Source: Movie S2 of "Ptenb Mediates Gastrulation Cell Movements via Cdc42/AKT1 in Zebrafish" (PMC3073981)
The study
The authors use antisense morpholino oligos to knock down ptenb, a zebrafish form of the lipid phosphatase PTEN (which counteracts PI3 kinase), and examine cell movements during gastrulation.

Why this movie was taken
It is the knockdown half of a pair; the other movie shows an embryo injected with a standard control morpholino. This embryo received 10 ng of the translation-blocking ptenb morpholino tMO1. It was removed from its chorion, mounted in low-melting agarose and filmed from 75% epiboly by DIC (transmitted light, no fluorescent marker) with a 40x water immersion objective. The cells of interest are leading edge hypoblast cells (marginal deep cells) on the lateral side of the embryo. Single panel; animal pole at the top, dorsal to the left, so anterodorsal is toward the upper left. One frame every 30 s for 1 h. No clock or scale bar is visible in the frames supplied.

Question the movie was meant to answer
How do lateral hypoblast cells in a ptenb morpholino-injected embryo move and form protrusions: what kinds, how long do they last, and which way do they point?

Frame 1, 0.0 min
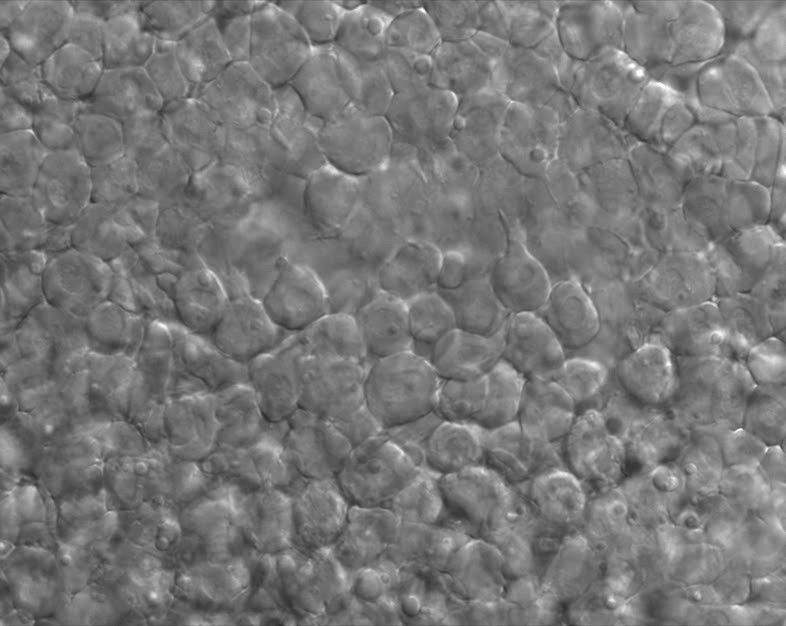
At 75% epiboly, lateral mesendoderm cells have internalised at the blastoderm margin and formed the hypoblast, which normally migrates over the yolk cell, beneath the epiblast, first toward the animal pole and then dorsally. Each cell pulls itself along with actin-rich lamellipodia and filopodia, while pressure-driven blebs can also push the membrane out. PI3 kinase makes PIP3, which recruits actin regulators and activates Akt, and Pten removes it. With ptenb translation blocked, PIP3 should rise or spread around the cortex, so the test is whether protrusions become more numerous, longer-lived or poorly aimed, and whether migration suffers.

Here the hypoblast front forms an uneven, loosely joined row of rounded cells facing a more open zone, with closely packed cells, probably epiblast, beyond it. The front cells are already polarised to some extent: one extends a long, tapering process toward the animal pole, a neighbour nearer dorsal ends in a small knob that could be a bleb, and a more ventral cell bears several short, finger-like projections on its animal side. Many others have smooth outlines, and followers behind the front are tightly packed. Internalisation has therefore occurred despite the morpholino, but one frame cannot give speed, persistence or protrusion lifetime.

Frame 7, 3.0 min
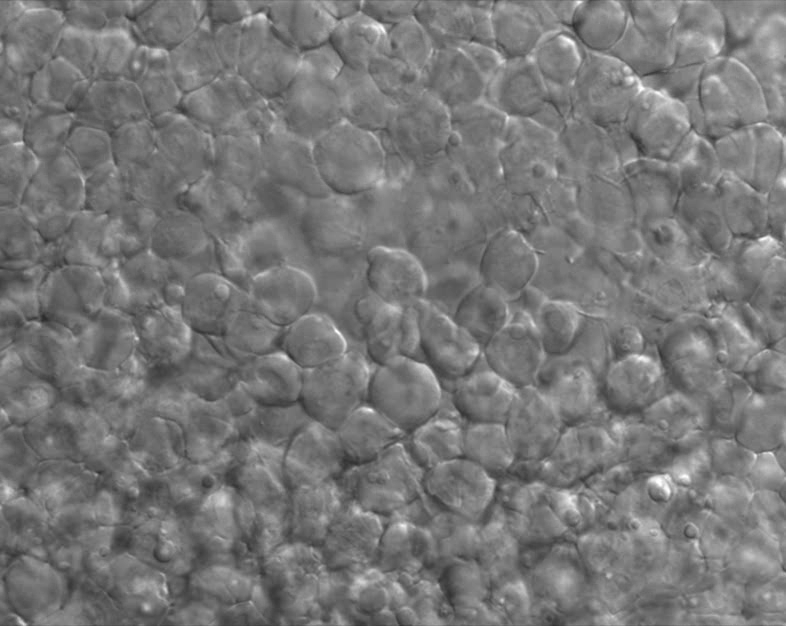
Single front cells remodel their protrusions within minutes, while the hypoblast front as a whole hardly advances. The cell with the long process toward the animal pole shortens it over about 2 minutes, turning teardrop-shaped and then nearly round, as its body shifts a short way in the same direction. This fits a process that gripped and was then pulled in by actomyosin, although part of it may simply have retracted.

The dorsal neighbour loses its knob within about a minute and rounds up with little net movement. The ventral cell exchanges its fingers for a rounded, bleb-like bulge that enlarges on its animal side and is still present after about 1.5 minutes. Another front cell ends with a thin process pointing ventrally, away from the expected anterodorsal path.

Polarity is therefore present but unevenly aimed. Excess or spread PIP3 could cause this, but without the control movie that is a guess.

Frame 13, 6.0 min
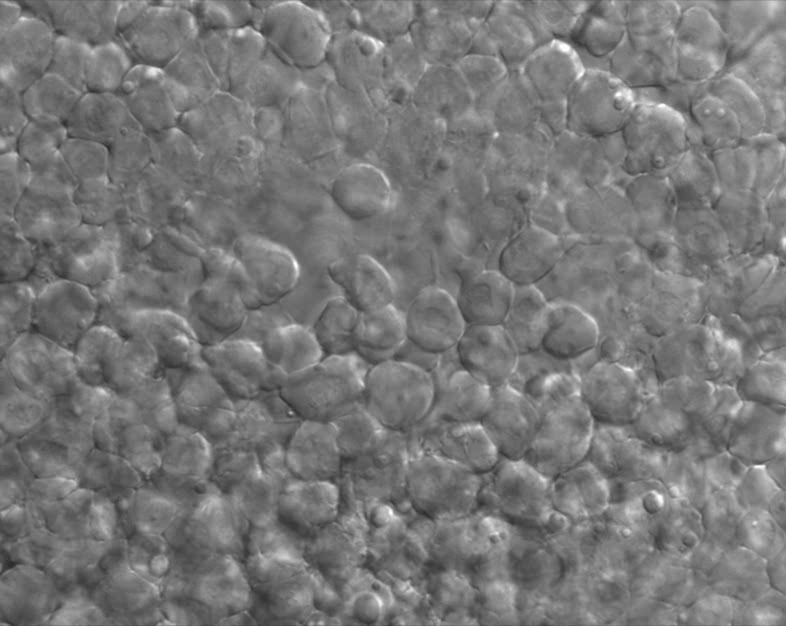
The lateral hypoblast cells keep making protrusions, but these yield little net travel: a large round cell just behind the front barely moves in 3 minutes. One dorsal front cell holds a tapering process toward anterodorsal for about 1.5 minutes and shifts less than half a cell diameter that way, the best match so far to the expected path.

The front cell that drew in its long process by 3.0 min now starts again, with a slender process toward the animal pole by 5.5 min, briefly alongside thin spikes pointing ventrally. The process ends beside a small round particle that was already there at 4.0 min, so the knob it seems to carry is not a bleb. A more central cell rounds up and then shows a fine, straight, filopodium-like process toward the animal pole. The cell that had a ventral process instead broadens ventrally into a smooth, rounded lobe, perhaps a bleb; the larger round profile beside it later could be a second cell entering focus.

Actin-based extension therefore still works, while its direction and its conversion into traction vary between neighbours. Spread PIP3 could explain this, but remains a guess.

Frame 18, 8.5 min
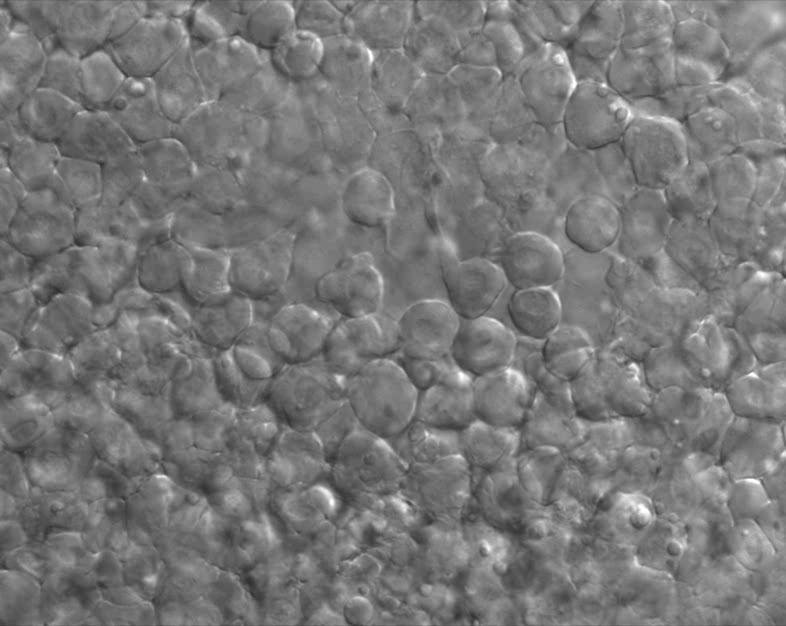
The front cells divide more clearly into those that sustain an extension and those that only churn their edge, yet neither travels far. A central front cell builds a broad-based process toward anterodorsal, clear by 7.0 min, which narrows, bends toward the animal pole and reaches a little over one cell diameter by 8.5 min. Its body shifts about a third of a diameter anterodorsally, so extension runs ahead of the body; actin assembly is probably outpacing adhesion and contraction. Its dorsal neighbour loses its filopodium, and the more ventral cell with the slender process rounds up in place.

The dorsal cell's anterodorsal process remains until about 8.0 min, and its body gains roughly half a diameter that way, so persistence may help traction. An isolated cell ahead of the front instead trails a thin strand toward the vegetal side. Farther ventrally, a cell swaps a bleb-like bulge for short fingers within 30 s and becomes ragged. The new round cell ahead of the ventral front probably came into focus rather than migrated there.

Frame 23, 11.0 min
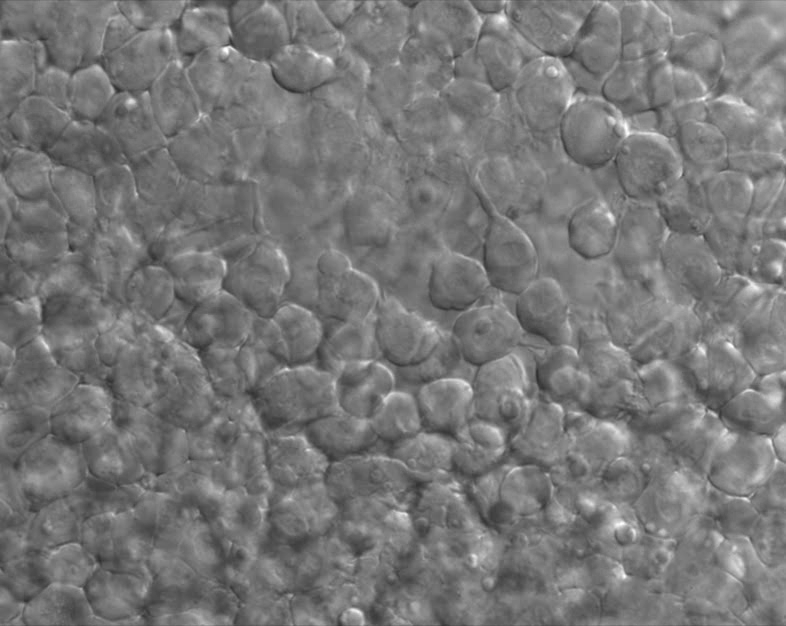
A second extension cycle starts as the first collapses, so neighbouring hypoblast cells cycle out of phase. The central front cell loses its long process within about a minute, briefly pushes a broad lobe toward the animal pole near 10.0-10.5 min, then rounds up after shifting less than a third of a diameter dorsally. Much of that process therefore probably retracted instead of pulling the cell forward.

The adjacent ventral cell, previously round, starts a process by 9.0 min. It lengthens by 10.0 min and persists to 11.0 min, aimed toward the animal pole and slightly dorsal, while its body becomes a teardrop and shifts up to half a diameter, mainly dorsally. Here the process appears to bear traction.

Aim also changes within minutes: a dorsal front cell swings a long strand from animalward and ventral at 9.5 min to straight animalward by 11.0 min. Others remain poorly aimed: one cell behind the front points thin strands ventrally, another forms a blunt vegetal-ventral lobe, and a dorsal front cell ends with a bleb-like knob. The ragged ventral cell smooths within 30 s, then regains fine spikes. Actin-based and probably pressure-driven protrusions thus alternate rapidly.

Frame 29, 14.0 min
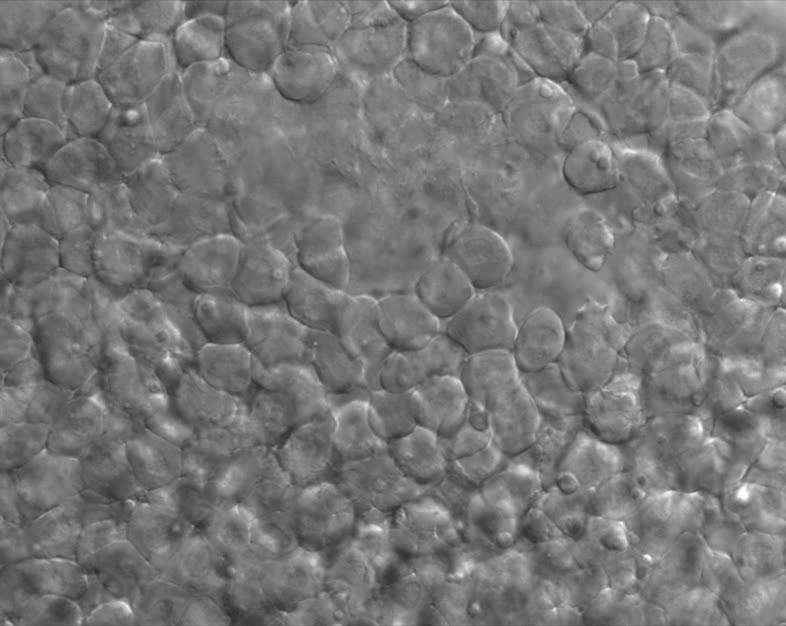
The hypoblast cells now gain some ground, mostly dorsally. The teardrop front cell keeps its process aimed toward the animal pole and slightly dorsal, so it has lasted about 5 minutes, although it thins to a strand. Its body rounds up and shifts about half a diameter dorsally and hardly moves animalward in the field. The overlying epiblast meanwhile slides about a quarter diameter vegetally and slightly dorsally, so relative to that layer the cell does gain a little animalward ground and part of its dorsal shift is shared. The process is probably steering or partly pulling it, while neighbour contacts may also contribute.

The dorsal front cell that bore a knob stretches toward anterodorsal near 12.0 min, and its body then follows by nearly one diameter by 14.0 min, the clearest travel on the expected path so far. That knob probably began as a bleb, and the cell body then flowed forward into the lobe.

Ventrally, activity converts poorly: one cell loses its ventral-vegetal tail and becomes a smooth oval, its neighbour keeps short spikes on its animal side, and a wrinkled, ragged cell stays in place for 2 minutes. Local cortical instability could explain this, but a role for PIP3 is unproven.

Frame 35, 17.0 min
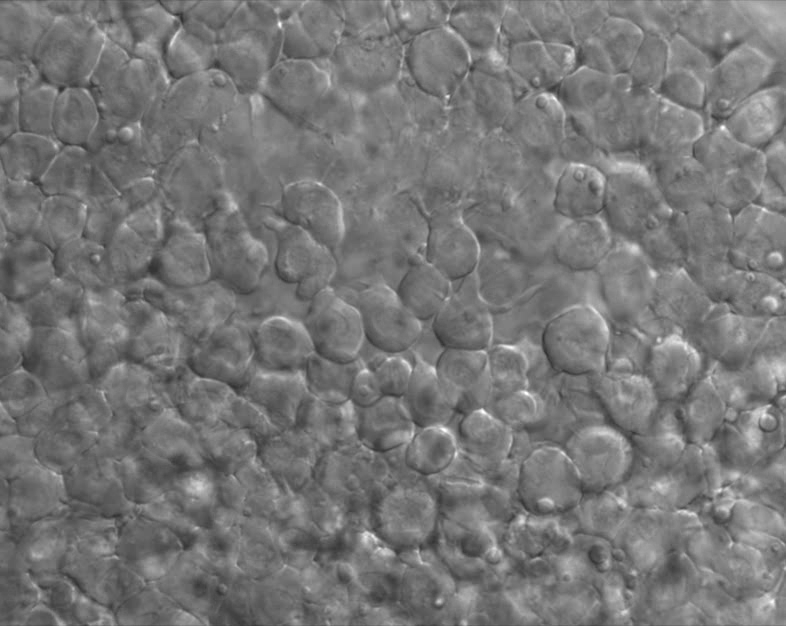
The hypoblast cells make their best animalward progress so far at the dorsal front, probably because a lobe there stays directed long enough for the body to fill it. The leading dorsal cell stretches toward the animal pole from 14.5 min, forms a rounded bulge by 16.0 min, then rounds up nearly a diameter farther on; a neighbour follows close behind. Another dorsal cell tapers anterodorsally; the round body at its tip was there at least 2 minutes before the cell reached it, so it is a particle and not a bleb.

The central front cell's process, now about 8 minutes old, spreads and forks at its tip, suggesting actin-based probing or gripping, perhaps at several sites. Its body again shifts about half a diameter dorsally, with little animalward gain.

By contrast, the cell just behind it extends a long, thin strand ventrally and animalward, clear by 16.5 min. The ventral spiky cell lengthens its spikes, swaps them for an anterodorsal extension near 16.0 min, then rounds up with only a slight dorsal gain. Directional control is therefore patchy rather than absent; altered PIP3 could contribute, but is not measured here.

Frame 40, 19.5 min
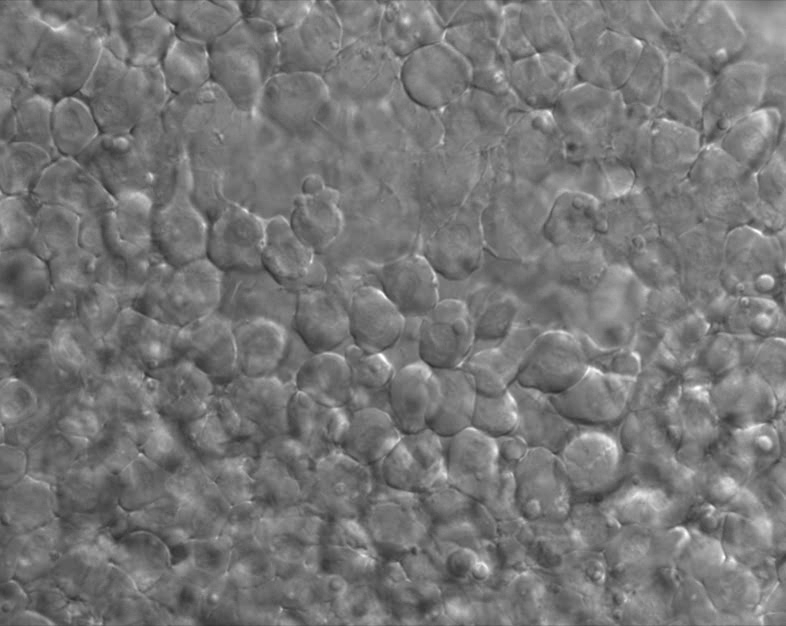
The dorsal front cells now carry the best-directed protrusions, while the earlier leader stalls. One dorsal cell grows a tapered process toward the animal pole from about 18.5 min, over one cell diameter long by 19.5 min, and its body gains roughly half a diameter that way, consistent with traction. Its neighbour keeps slender animalward processes. The leading dorsal cell instead broadens, turns irregular and ends with small rounded bulges, probably blebs, without advancing.

The central cell's forked process, now over 10 minutes after it first appeared, resolves into separate fine strands while the body barely moves. They may be spread adhesions, or remnants drawn out as the process retracts. The cell behind it loses its ventral strand within about a minute and rounds up.

Ventrally, a cell pushes a blunt lobe dorsally beneath the large round cell and follows by about half a diameter, suggesting that movement along neighbours contributes. Epiblast cells also shift slightly vegetally, through epiboly or drift, so small vegetal displacements of the hypoblast need not mean reversed migration.

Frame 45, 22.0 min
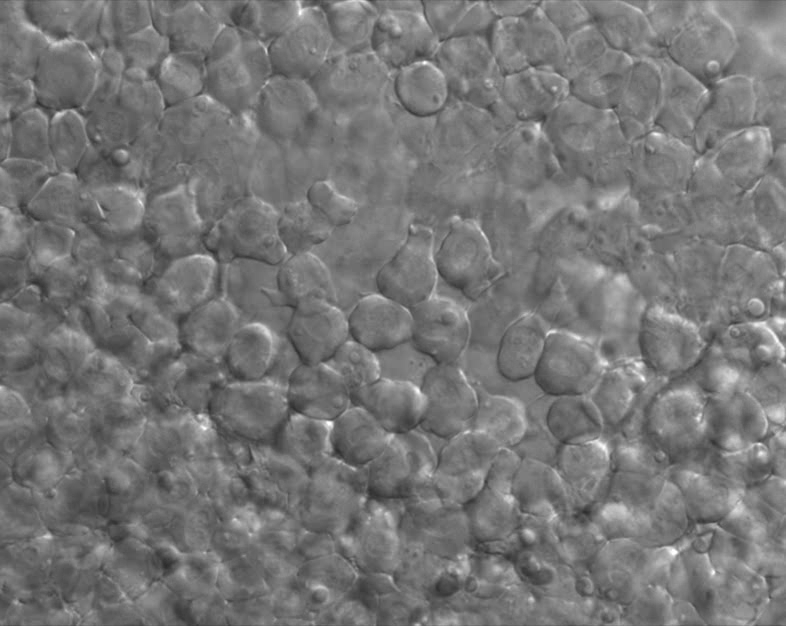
Most of the well-aimed protrusions now collapse with little gain in position, so the weak step seems to be turning extension into traction. The dorsal cell with the tapered process toward the animal pole first broadens it, then takes it in over about 2 minutes and becomes squat by 21.5 min, its body advancing at most a quarter diameter, which weakens my earlier traction reading. The central front cell keeps a process until about 21.5 min, some 12 minutes after it arose, then rounds up in place with short animalward knobs and ragged ventral-vegetal spikes, so those strands were probably failing attachments.

The cell behind it is the exception: it forms a blunt animalward process by 21.5 min and moves up nearly level with the front. The leading dorsal cell still churns, going from bulges to spikes to a rounded lobe, without advancing. Farther ventrally, a cell extends animalward by 20.5 min but becomes a smooth oval in place by 22.0 min. Poor adhesion or unbalanced contractility could explain this; a PIP3 link remains a guess.

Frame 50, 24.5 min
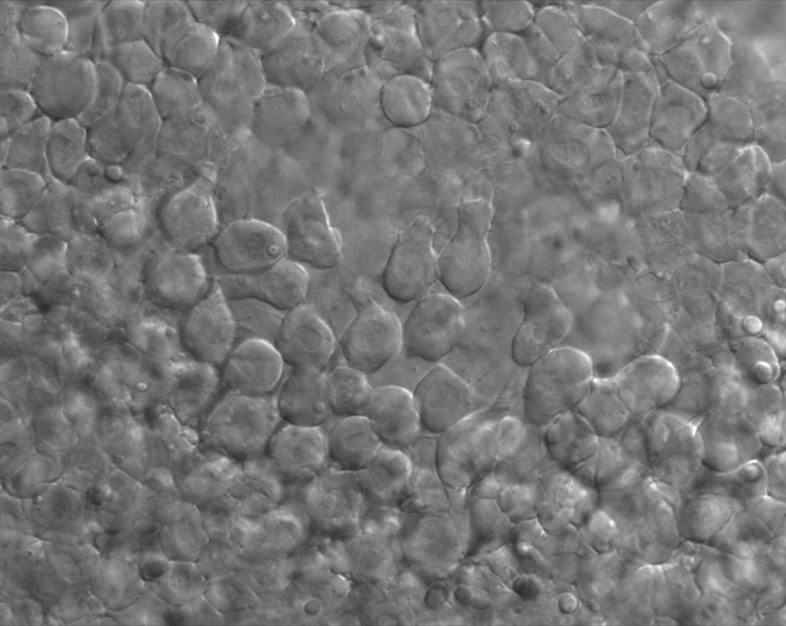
The front cells re-extend toward the animal pole, so their earlier collapses reset protrusion without abolishing polarity. The central front cell loses its ventral-vegetal spikes by about 23.0 min and rebuilds a broad-necked process nearly one body diameter long by 24.5 min. Its dorsal neighbour keeps the process present since 21.5 min, yet neither body gains ground visibly; slight vegetal displacement of the whole field may mask a small advance.

Farther ventrally, a rounded lobe on a narrow neck appears beside a smooth oval cell by 23.5 min and by 24.5 min broadens and seems continuous with it. This fits pressure-driven expansion followed by cytoplasmic inflow, although an overlapping second cell is possible.

The ventral cell with an animal-side fringe smooths by 23.0 min and shifts about half a diameter vegetally and slightly dorsally relative to its surroundings, so the fringe may have been trailing retraction fibres. The leading dorsal cell still swaps lobes and spikes in place. Weak traction remains likely; its link to PIP3 is untested.

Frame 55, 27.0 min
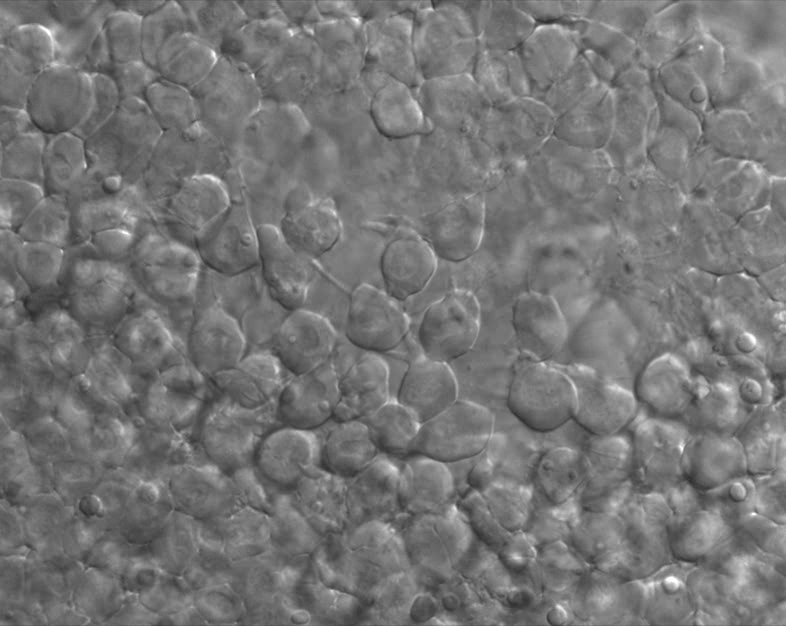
The central front cell now converts extension into travel, which weakens my view that traction generally fails. Its process lengthens and tapers toward the animal pole by 25.0-25.5 min, and as it narrows the body advances about half a diameter by 27.0 min, despite slight vegetal displacement of the epiblast. Contraction against a gripped tip would explain this sequence.

The adjoining dorsal cell drops its process and rounds up; fine strands pointing dorsally then appear between the two, of uncertain origin. Farther dorsally, one cell's body fills its animalward process, its neighbour shifts dorsally and grows a slender animalward process, while the former leader again turns ragged without advancing. A cell behind the front extends a straight filopodium anterodorsally, nearly one diameter long, within 30 s.

Ventrally, the lobe and oval seen at 24.5 min form one outline by 25.0 min, favouring a single cell. Its lobe shrinks, re-forms by 26.5 min and shrinks again with little advance, consistent with repeated pressure-driven expansion.

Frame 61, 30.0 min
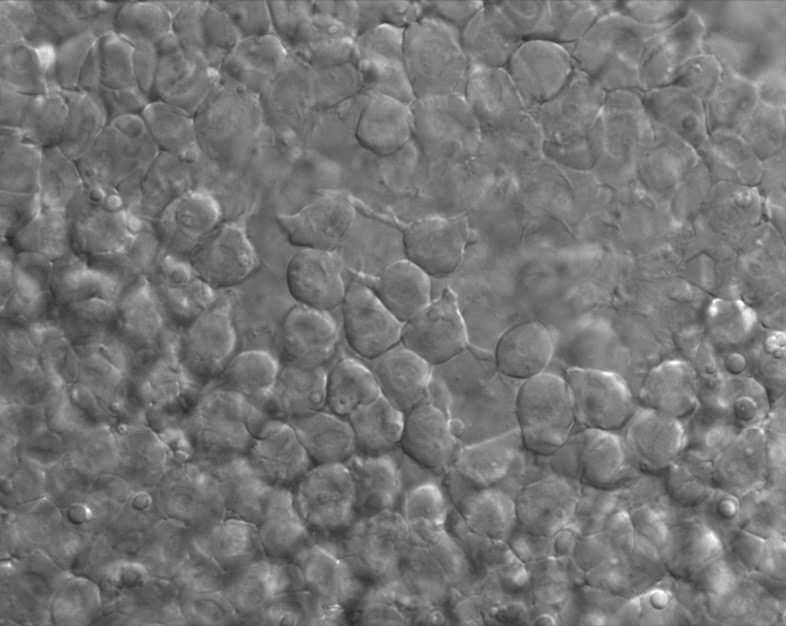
The front cells redirect their protrusions toward one another, so contact between neighbours now competes with anterodorsal migration. The central front cell rounds up by 28.0 min, then pushes a neck dorsally and draws it into a strand about one diameter long, reaching the former dorsal leader by 29.5-30.0 min. The strands of uncertain origin at 27.0 min therefore probably belong to this cell. Its body shifts about half a diameter dorsally, more than half of it while the neck and strand form, as tension along the strand would produce. The former leader stretches sideways into a pointed shape with little advance, while the elongated dorsal cell rounds up and moves about half a diameter ventrally, against the expected path.

A cell behind the front extends a strand ventrally from 29.0 min toward the ventral oval cell, whose side bears a knob at 29.5 min; by 30.0 min that cell is round and the strand touches it. The adjacent large round cell inflates a vegetal bulge, probably a bleb.

Protrusive activity remains vigorous but poorly aimed; adhesion between cells or altered PIP3 could contribute.

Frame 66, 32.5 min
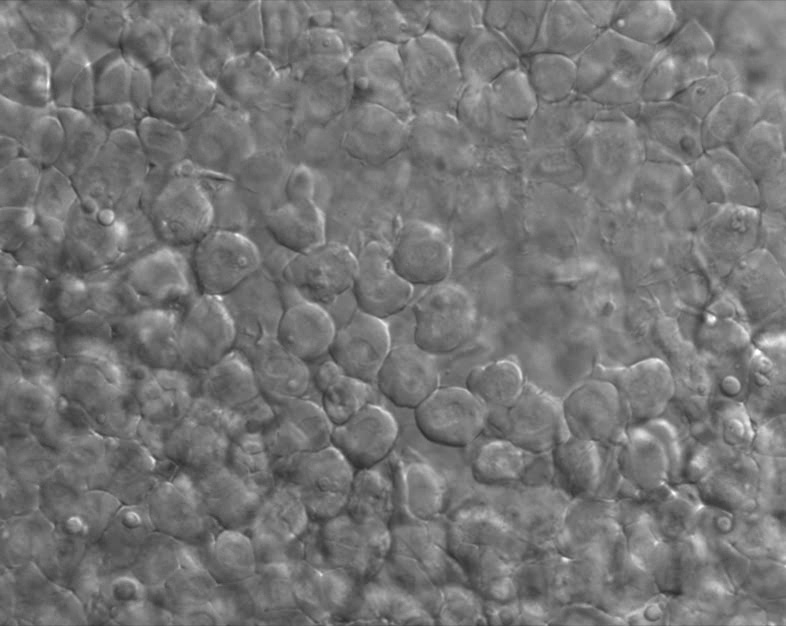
The hypoblast cells now let go of their long reaches across the front, and neighbours close ranks mainly through short shifts along it. The central front cell's strand still spans to the former dorsal leader at 31.0 min but thins by 31.5 min and is gone by 32.0 min, leaving the cell round and only slightly farther dorsal. Its dorsal shift thus slowed before the strand was lost, so any pull had already become weak. The freed former leader shifts under half a diameter dorsally, then at 32.5 min pushes out a rounded, necked lobe animalward, probably a bleb.

The other strand also disappears as the ventral oval cell moves about half a diameter dorsally, beyond the field's small vegetal drift, while a follower extends ventrally and moves up, closing the cleft between the two groups. This would fit traction through cell contacts. Farther ventrally, one cell lays a tapered process dorsally over its neighbour and gains nearly half a diameter. Dorsal steering therefore persists locally despite the morpholino.

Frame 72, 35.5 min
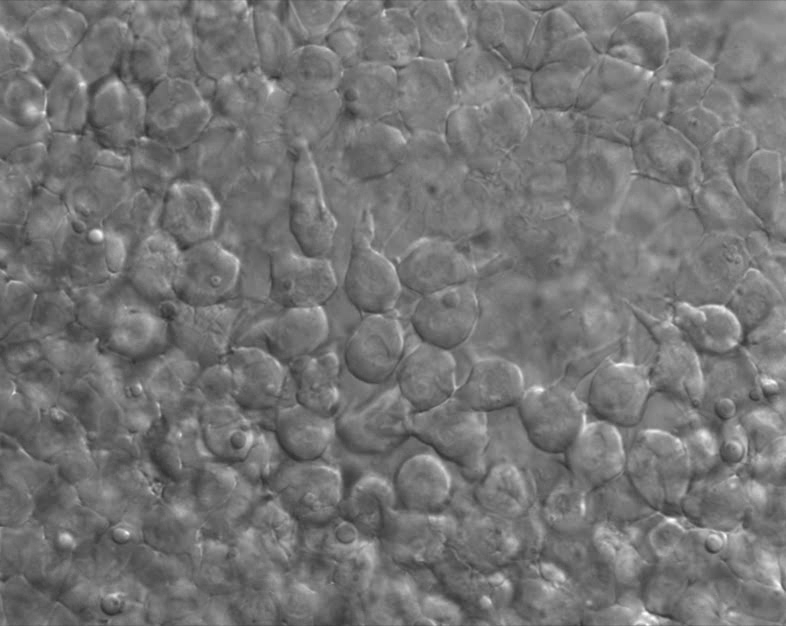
The hypoblast front renews its animalward polarity, and one protrusion appears to change type. The former dorsal leader loses its bleb-like lobe by 33.5 min, tapers from 34.0 min and carries a process over one diameter long by 35.5 min, suggesting actin-driven extension after a pressure-driven bulge. Its body gains perhaps a third of a diameter after allowing for vegetal drift. A more ventral neighbour follows, sharpening a blunt lobe from 34.5 min into a slender process. The former leader's earlier churning was therefore not a lasting loss of polarity.

Farther ventrally, the cell with the dorsal process briefly extends a broader lobe, rounds up by 34.0 min and moves about half a diameter dorsally. Its neighbour slips behind the front, so contacts rearrange. The next cell instead sends a strand ventrally and animalward. An outlying ventral cell's anterodorsal process persists from 33.0 min but shortens after 34.5 min with modest gain. Aim remains mixed; altered PIP3 is still a guess.

